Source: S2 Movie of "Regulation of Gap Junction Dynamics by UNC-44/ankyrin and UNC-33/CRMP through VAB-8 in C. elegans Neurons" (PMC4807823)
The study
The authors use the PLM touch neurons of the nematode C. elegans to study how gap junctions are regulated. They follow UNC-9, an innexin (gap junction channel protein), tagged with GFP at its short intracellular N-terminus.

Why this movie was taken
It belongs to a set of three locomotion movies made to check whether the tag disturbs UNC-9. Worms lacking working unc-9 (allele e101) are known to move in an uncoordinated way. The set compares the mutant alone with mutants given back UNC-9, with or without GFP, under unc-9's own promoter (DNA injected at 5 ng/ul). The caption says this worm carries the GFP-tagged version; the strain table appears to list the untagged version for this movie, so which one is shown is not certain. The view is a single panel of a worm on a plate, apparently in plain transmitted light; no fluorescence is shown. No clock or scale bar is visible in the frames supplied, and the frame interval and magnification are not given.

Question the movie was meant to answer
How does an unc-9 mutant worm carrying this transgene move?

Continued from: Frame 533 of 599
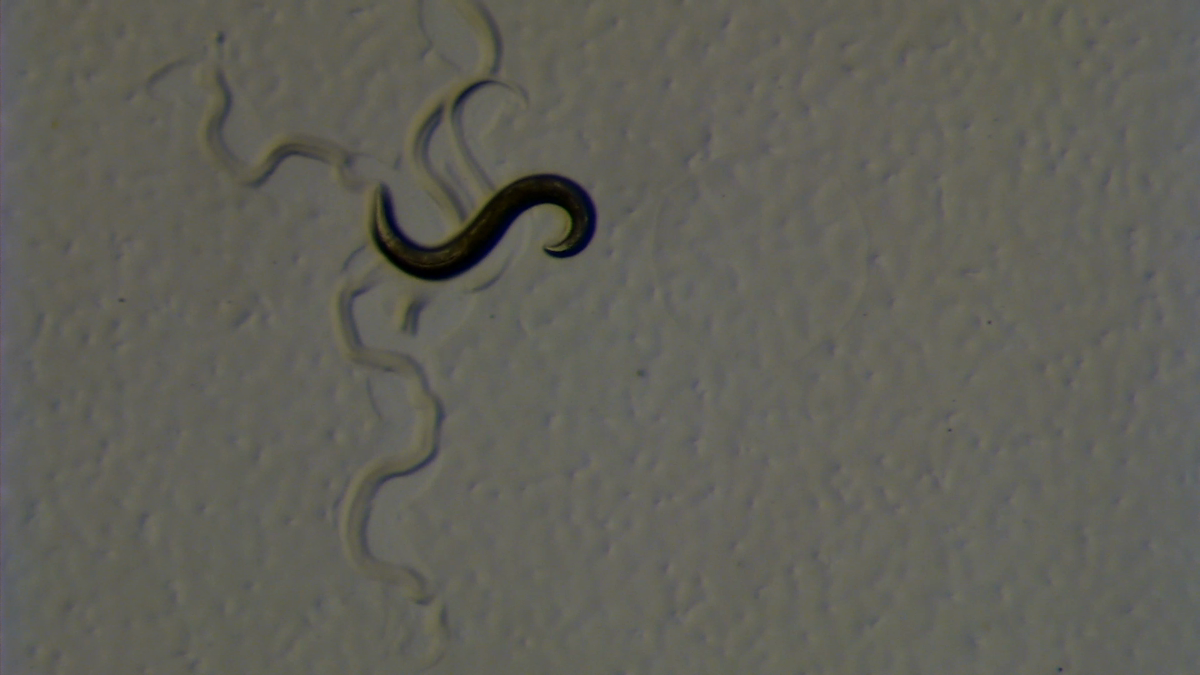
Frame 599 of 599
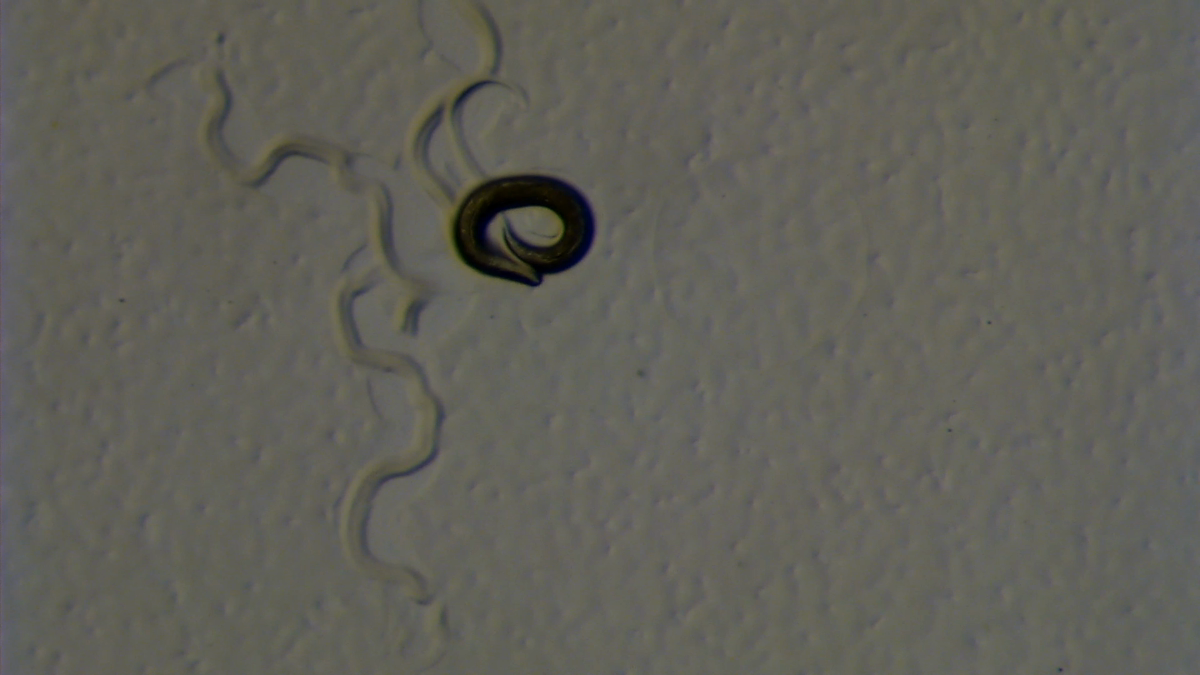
The worm ends its second reversal in a closed omega-like turn, probably as AVA-driven backing gives way to a turning command. It first backs by roughly another third of its length. The tail hook tightens until the tip meets the midbody, while its outer curve stays nearly fixed on the agar. As the last opposite bend runs out through the head, backing stops and the tail no longer gains ground. The head then sweeps toward the inside of the loop and meets the posterior body, leaving almost the whole body bent to one side.

The head sweep goes on for some 30 frames after the retreat has ended, so the arriving wave alone probably does not explain it. SMDV and RIV may drive it, if the inner side is ventral. In other work, touch-evoked reversals of this kind usually end with a deep ventral head bend in which the head touches the body (PMC3614513). The tail curling first is less typical, and abnormal coiling remains possible, because the movie ends before the ring opens or forward crawling resumes.

Overall, this worm crawls both ways in smooth waves without kinks and backs after contact in both probe trials. That supports substantial UNC-9 function; rescue and tag tolerance still depend on the mutant comparison and the strain's identity.

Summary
The worm crawls by alternately contracting dorsal and ventral body-wall muscle and passing each bend along its body. In other work, AVB drives B-type motor neurons for forward waves and AVA drives A-type for backward waves, with UNC-9 contributing electrical coupling in both circuits.

The worm first crawls forward by about one body length (1–133), the tail mostly following the head's path. A brief probe contact on its flank (about 110–116) does not stop it. When the probe returns and lies across the head (127–134), it backs with tail-to-head waves for about 1.4 body lengths, until about 290. It then makes a deep open turn and crawls forward again, and by 407 the deep bend has left through the tail. It pauses from about 407 to 428, starting before any visible contact. It has resumed by 439, when the probe lies behind its head; by 457 it is backing again, for about one body length. This second reversal ends in a closed loop at 599, before any exit is visible. Command-neuron switching is inferred from posture and direction. Times are frame numbers because the frame interval is unknown.

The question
This worm moves in a coordinated way. It carries smooth, alternating bends forward (1–133, 300–405) and backward (137–290, 447–533), usually with modest slip and no sharp kinks, and it backs after contact in both probe trials. It also changes direction through a deep turn (290–381).

The companion movies support rescue. The mutant alone, touched near the head, backs only about one body length in some 540 frames, roughly a fifth of this worm's rate if both were filmed at the same speed, and never resumes forward crawling. The worm in the other rescue movie reverses, turns and crawls at about this worm's pace. That is one animal per movie, and normal speed or wave shape still requires wild type. Each forward run here is also only about one body length. In other work, *unc-7* mutants, which move much like *unc-9* mutants, can back smoothly at first and typically kink within one body length forward, so rescue was scored over several lengths (PMC2694797). Tag tolerance stays open because the strain may carry untagged UNC-9; in that study a GFP tag on the other end of UNC-9 rescued only partly. Locomotion does not test PLM junctions directly.

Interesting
1. Both reversals far outlast visible probe contact and end in deep turns (open by 333, closed at 599). In wild type, long touch-evoked reversals usually end in omega turns (PMC3614513), and the other rescue worm also turns after a long reversal, so touch probably triggers a normal escape sequence; UNC-9 dosage could still alter its length. The sequence is clear; its cause is uncertain. Compare reversal length and turn type across genotypes, with AVA calcium imaging.

2. The second reversal's tail bend passes about 200° at 533 and tightens until the tip meets the midbody, whereas tail bends in the first reversal reach at most about 150°. A-type drive may be stronger, or altered coupling may unbalance opposing muscles. The depth is clear; abnormality is a guess. Measure curvature against wild type and restore UNC-9 only in muscle or A neurons.

3. The worm slows as the probe's shadow appears and stands still without visible contact (about 407–428), and its head bends before its body advances. It may sense vibration or air movement, or pause spontaneously. The pause is clear; a response to the probe is weakly supported. Repeat with sham approaches and *mec-4* mutants, recording unseen contact from the side.

